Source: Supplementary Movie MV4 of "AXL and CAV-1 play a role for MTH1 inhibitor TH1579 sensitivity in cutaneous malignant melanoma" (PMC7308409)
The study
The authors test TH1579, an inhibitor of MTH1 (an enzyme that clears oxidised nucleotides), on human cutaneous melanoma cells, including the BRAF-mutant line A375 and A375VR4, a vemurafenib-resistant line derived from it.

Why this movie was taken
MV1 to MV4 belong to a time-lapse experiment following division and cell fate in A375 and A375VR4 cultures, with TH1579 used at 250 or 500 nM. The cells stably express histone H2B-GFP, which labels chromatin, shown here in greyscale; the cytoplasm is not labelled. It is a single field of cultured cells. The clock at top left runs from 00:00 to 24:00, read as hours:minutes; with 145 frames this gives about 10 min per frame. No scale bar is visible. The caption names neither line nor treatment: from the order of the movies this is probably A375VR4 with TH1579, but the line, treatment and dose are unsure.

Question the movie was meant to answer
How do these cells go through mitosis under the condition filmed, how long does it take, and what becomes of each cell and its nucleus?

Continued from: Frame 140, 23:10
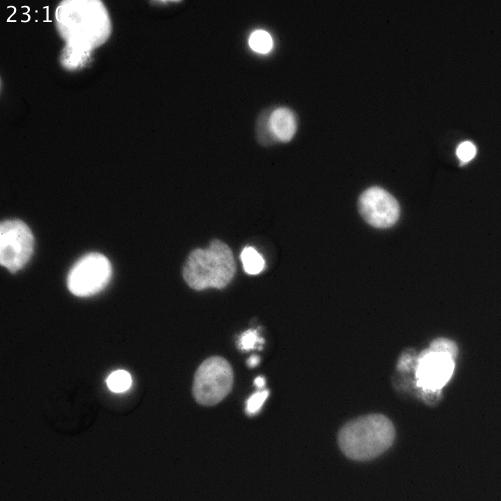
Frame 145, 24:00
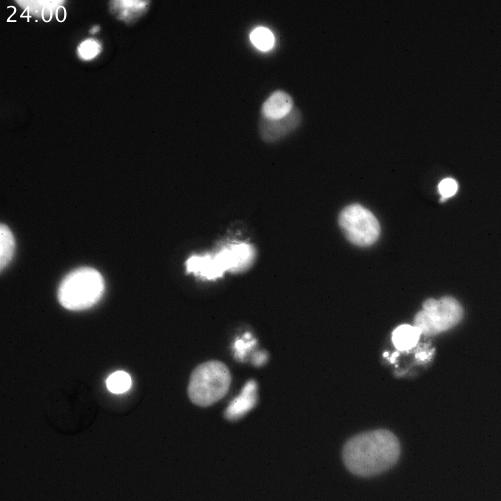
The grainy central nucleus was in prophase: by 23:20 its chromatin had resolved into separate, scattered chromosomes, which implies nuclear envelope breakdown. So a daughter of the prompt 03:10 division has completed interphase and entered its own mitosis. By 23:30 most of its chromosomes had gathered into a broad bar with arms projecting on both sides, and it is still unsegregated at 24:00. Forty minutes is too short to call this arrest, and the adjoining corpse obscures alignment.

The lobed right-hand nucleus survived its contact with the apoptotic remains. It separated intact by 23:40 with decondensed chromatin, so the bright ragged mass was overlap. Likewise, the bright upper-left nucleus shed its apparent lobe by 23:20 as a compact body with a small fragment, leaving a smooth outline, so that was passing remains.

The uppermost cell's two nuclei swivelled yet stayed together seven hours after anaphase, so a binucleate cell remains likely. Over 24 hours, entry into mitosis continued, but most followed cells then stalled for hours. Five died in mitosis, two reached anaphase only after about ten and eleven and a half hours, and two at the field edge left mitosis sooner, probably by dividing. This fits a spindle or attachment defect that cells sometimes overcome, though the movie cannot identify its cause.

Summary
H2B-GFP follows chromatin as melanoma cells condense, align and separate their chromosomes. All visible cells began in interphase at 00:00. Two condensed by 02:40: one reached anaphase by 03:10 and re-formed two nuclei by 03:50, while its neighbour stalled. From then on, cells kept entering mitosis but most were held there for hours. Their chromosomes repeatedly spread and regrouped, and the uppermost cell formed a bar flanked by stray chromosomes. This suggests spindles that pull but cannot attach or align every chromosome, probably keeping the spindle assembly checkpoint active.

From 09:40, arrested chromatin collapsed into dense spheres or fragments, and several cells then shed beads, consistent with apoptosis in mitosis. Others escaped. The upper-left cell, condensed at 03:50, entered anaphase at 13:40 and its chromatin decondensed into two bodies by 14:10. The uppermost cell, condensed at 05:30, entered anaphase at 17:00 and formed two nuclei that stayed together to 24:00. Two cells at the field edge probably divided with one daughter out of view. At 23:20 a daughter of the first division entered mitosis in its turn and had not visibly segregated by the end.

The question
The movie partly answers it. Most followed cells entered mitosis normally, failed to align their chromosomes stably (07:40) and stayed condensed for hours. Only one completed division in view was prompt, within an hour of interphase-like chromatin. Five cells clearly collapsed or fragmented without anaphase, about 3.3 to 8 hours after entry. Two segregated their chromosomes late, after almost 10 and 11.5 hours; the second is probably binucleate. The bottom-edge and left-edge cells left mitosis after about 1.5 and 3 hours, and their halved H2B signal favours division over slippage. Death was therefore the commonest fate but not a large majority.

In MV1 and MV3 of the same set, the divisions timed mostly took 20 to 50 minutes, with one near two hours, and no arrest ending in death was noticed in the frames sampled; MV2 shows arrest and death like this movie. That fits MV2 and MV4 being the drug-treated ones, but their conditions are not stated here. With no spindle or membrane marker, the movie cannot prove the mechanism. The related inhibitor TH588 impairs chromosome congression by suppressing microtubule turnover in the spindle, leaving cells to arrest, die or divide with uncongressed chromosomes (PMC8657032), which resembles what is seen here.

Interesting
1. The uppermost cell lost and rebuilt its bar for hours, with stray chromosomes on both sides, yet reached anaphase once no stray was visible (16:50). Intermittent attachment of pole-side chromosomes could delay checkpoint release. I am confident in the rearrangements, less so in the cause, since tilting contributes. Live tubulin and kinetochore labels with Mad2 imaging, compared with CENP-E inhibition, would test it.

2. That cell's two anaphase masses matched in size and H2B signal to about 3% (17:10), yet its nuclei stayed together for seven hours, one small and bright, the other broad and dim (19:40, 24:00). Failed cytokinesis after near-equal segregation fits best, with the brightness contrast coming from spreading, overlap or depth. I am moderately confident. A membrane marker and z-stacks would test it, and chromosome FISH would show small errors.

3. Death came after about 3.3 hours in the central cell and 6.5 to 8 in the other four, while two cells lived through 10 hours or more of arrest and still segregated. Arrest duration alone therefore does not set fate. The difference is clear; its source is unknown. In other cells, death and slippage pathways compete independently during arrest (PMC3006339). Live caspase, Mcl-1 and cyclin B1 reporters could show which pathway runs faster in each cell.

